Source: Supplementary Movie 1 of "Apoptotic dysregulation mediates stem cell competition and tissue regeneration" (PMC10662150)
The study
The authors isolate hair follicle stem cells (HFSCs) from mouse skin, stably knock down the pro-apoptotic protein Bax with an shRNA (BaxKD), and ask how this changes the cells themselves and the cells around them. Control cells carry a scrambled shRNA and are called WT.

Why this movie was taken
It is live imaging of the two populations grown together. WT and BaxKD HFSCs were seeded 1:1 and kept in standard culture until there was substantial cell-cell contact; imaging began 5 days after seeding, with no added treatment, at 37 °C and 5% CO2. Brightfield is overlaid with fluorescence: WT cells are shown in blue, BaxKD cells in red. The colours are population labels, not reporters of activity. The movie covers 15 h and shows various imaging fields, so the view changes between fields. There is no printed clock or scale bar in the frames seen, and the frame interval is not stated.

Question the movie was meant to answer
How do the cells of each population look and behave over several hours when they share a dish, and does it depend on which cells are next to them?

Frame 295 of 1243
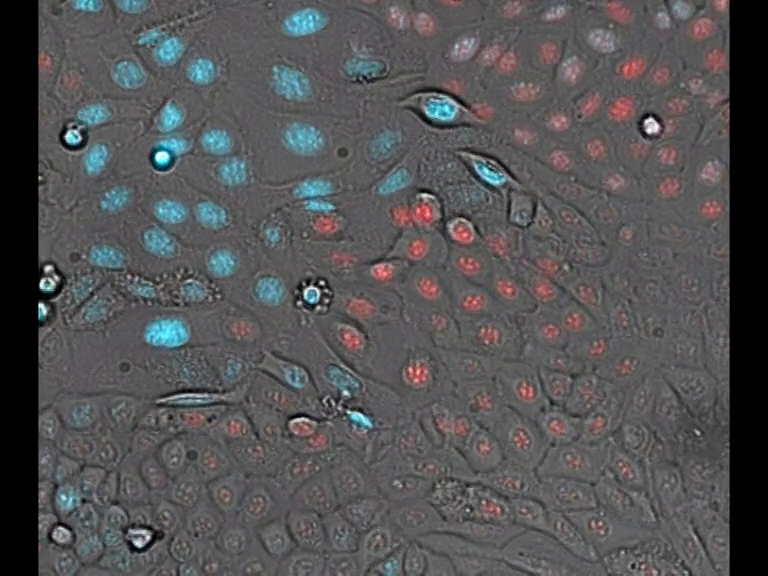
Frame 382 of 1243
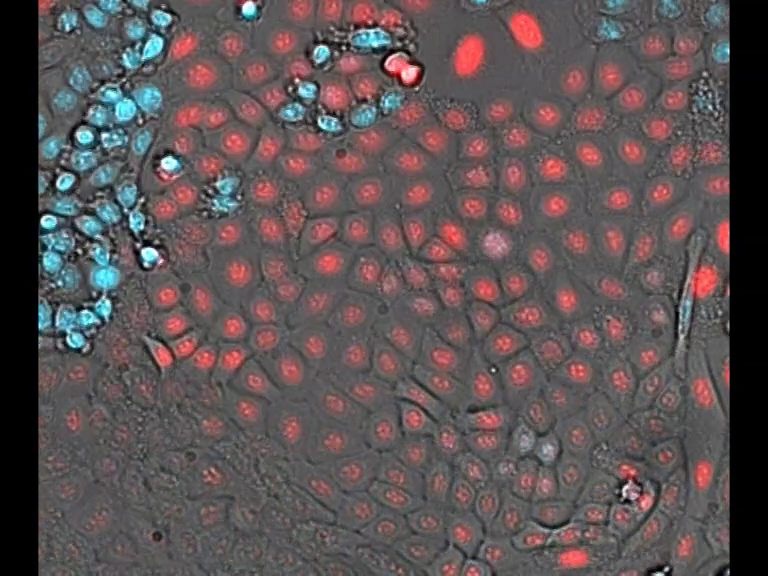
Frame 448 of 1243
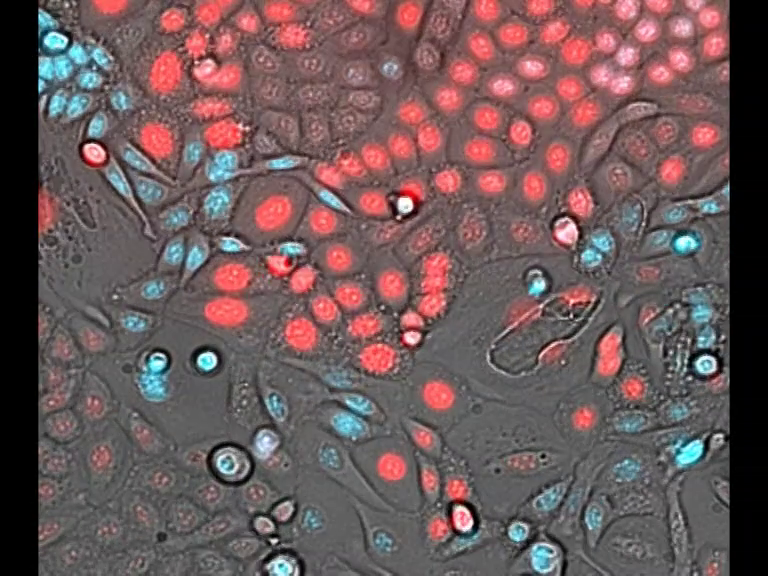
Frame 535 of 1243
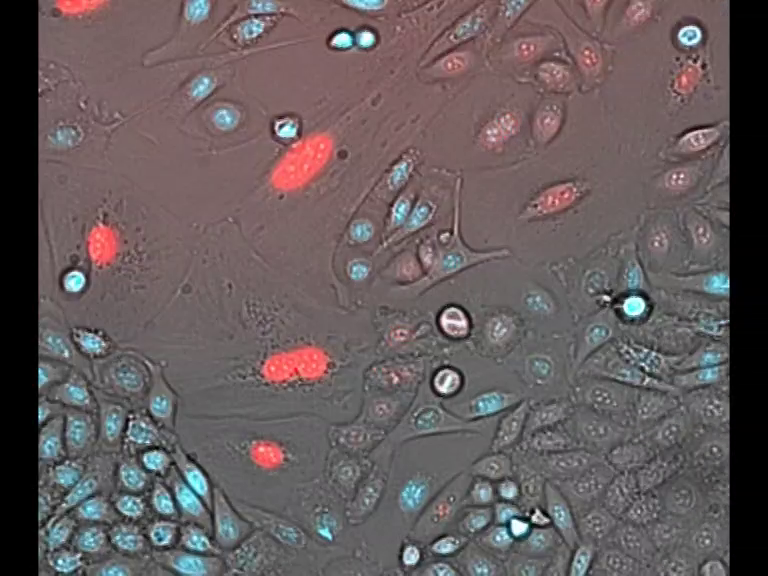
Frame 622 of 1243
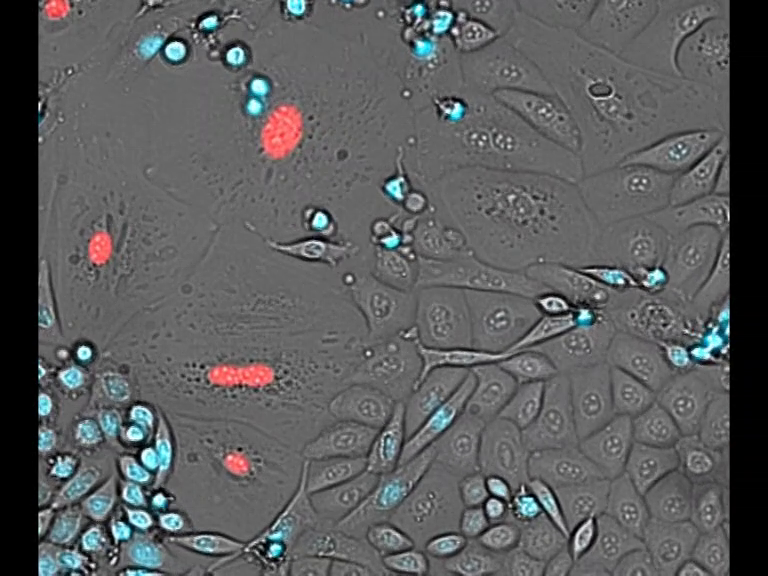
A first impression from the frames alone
Five days of tolerated co-culture, then mass WT collapse within one imaging session: possible label- or light-dependent killing. Seen: several fields open with largely flat WT cells, although imaging began 5 days after seeding, and most then contract within a single clip. The seventh and eighth fields share cells and were filmed in parallel. Inference: the onset may be tied to the start of imaging rather than to slow competition. WT cells carry a different, shorter-wavelength-displayed label, so excitation of that fluorophore could stress WT cells selectively. A confluence threshold reached on day 5 would look similar. The background and notes do not separate these.

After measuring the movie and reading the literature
Mass rounding starts hours after filming begins
In one film of stem-cell co-cultures that had shared a dish for five days, the share of rounded normal cells barely changed for about four hours and then climbed in 13 of 14 fields; whether filming itself triggers this was never tested, and the colour label does not explain which cells are lost.

No file here can show that filming causes the collapse: there is no unfilmed region, transfer-only plate, light series or filmed label swap. What can be tested is timing. Normal (WT) hair follicle stem cells beside Bax-depleted cells do round up during this recording. The clips are separate positions; fields 7 and 8 were filmed in parallel. Scored by the dark brightfield ring of a rounded cell, the pooled WT rounded fraction stayed at 9-12% for about four hours, then climbed to 50%. Thirteen of fourteen fields accelerated, and twelve or thirteen did so at every ring cut-off tried. Near haze-free fields 7-9 show the lag too. With TNFalpha (Movie 2) the same counter rises from about 2 h. Bright BaxKD nuclei round far less.

Several measurements temper this. Onsets spread from 4.1 to 12.4 h, so the fields are loosely grouped rather than synchronous. Background texture sharpens late in every clip, and a contrast-normalised score keeps the lag but shrinks the rise from about 5-fold to 2.4-fold, with little rise in some fields. Rounding is not proof of death, and all fields come from one recording.

The first reader's wording needs correction. The five days were not tolerated: one WT object in ten is already rounded at the start, and unfilmed cultures fall to 23% WT by day 3. The label does not choose the loser. Fig 1m films WT-GFP with BaxKD-RFP, while flow cytometry uses BaxKD-GFP, and WT declines in both kinds of assay. Differently labelled WT populations coexist stably, and silencing TNFalpha in BaxKD or TNFR1 in WT stops the loss without filming.

A session-linked trigger remains the best reading at about 40%. Steady competition predicts rounding from time zero. From the paper's own plots, filmed fields shift about 2.6-fold in 15 h, while bulk culture takes about four days (inference from Figs 2b and 2h); choosing boundary fields could explain part. Fig 2f shows WT largely spread at 6 h and clumped at 15 h, unremarked. A shared day-5 density threshold fits nearly as well, and light cannot be separated from transfer or warming: rounding did not follow the haze map, a rough proxy, and the doubly framed overlap was inconclusive.

Phototoxicity in live imaging (PMC8718804) and filmed contact-dependent competition (PMC4511643) are known. Only the lag in this film is left as new. The deciding test is to compare filmed and never-lit regions of one well at 15 h, with a transfer-only plate alongside.

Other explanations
(a) Shared day-5 culture clock, such as a confluence or contact threshold: about 25%. For: filming was started once contact was substantial, and one dish shares feeding and age. Against: sparse fields 4, 7 and 11 accelerate as well; untested.
(b) General phototoxicity, with Bax knockdown protecting winners: about 15%, untested. For: lag then acceleration, fading red haze and dimming red nuclei (bleaching, warming and display scaling not separable). Against: rounding was higher in the brighter haze half in only 4-5 of 14 fields (proxy only). Twice-framed overlap cells in field 8 rounded earlier at about 6 h (6/47 vs 1/112) but ended similar (18/45 vs 39/113), confounded by the colony edge.
(c) Steady competition with field-by-field timing and no common trigger: about 12%. For: onsets from 4.1 to 12.4 h and about 10% rounded at the start. Against: early net rate near zero.
(d) Killing through the WT label: about 5%. For: Fig 1m films WT H2B-GFP and BaxKD H2B-RFP, so WT may carry the blue-excited label here. Against: flow uses BaxKD-GFP, WT GFP-negative, legends give WT-RFP, and WT still lose.
(e) Focus or scoring artefact as the main cause: about 3%. For: sharpness rises in every field. Against: rounded cells are plain by eye in fields 4, 7, 8 and the lag survives normalisation.

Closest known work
PMC10662150 (source, opened): same cells and loss, mechanism by TNFalpha; no lag or filming control reported. PMC8718804 (opened), nearest for the filming concern: blue light for GFP imaging impairs a mammalian line, with a model of delayed death; no co-culture. PMC4511643 (opened), nearest for filmed competition: contact-dependent loser death over 72 h in U2OS, only touching losers dying; here WT rounding is also common away from bright BaxKD nuclei. PMC11567556 (opened): light dose in organoid imaging shifts stress and death genes. PMC11432084 and PMC12738901 (abstracts only): media photosensitisation; phototoxicity testing. Left as new: only the measured lag in this film (13 of 14 fields) and its earlier counterpart with TNFalpha.

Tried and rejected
The first rounding index used the minimum over colours; fading red haze darkens cyan pixels and could fake an onset near 4 h, so it was replaced by green-channel scoring. A patch overlap search returned nothing, probably a timeout; replaced in a check. Falling flat-WT counts early in hazy fields are partly detection loss and are not used as death. Contrast-normalised scoring halves the size of the rise and loses it in some fields; reported as adverse although it miscalls quiet and crowded fields. Contact: late rounded fraction by distance from bright BaxKD nuclei 51, 50, 40, 39, 28% (0-15, 15-40, 40-80, 80-140, over 140 px), a shallow gradient; field 8: 20, 42, 24, 30, 38%. Dim BaxKD are missed, so contact killing is not disproved. Light-dose tests by haze map and overlap were inconclusive.

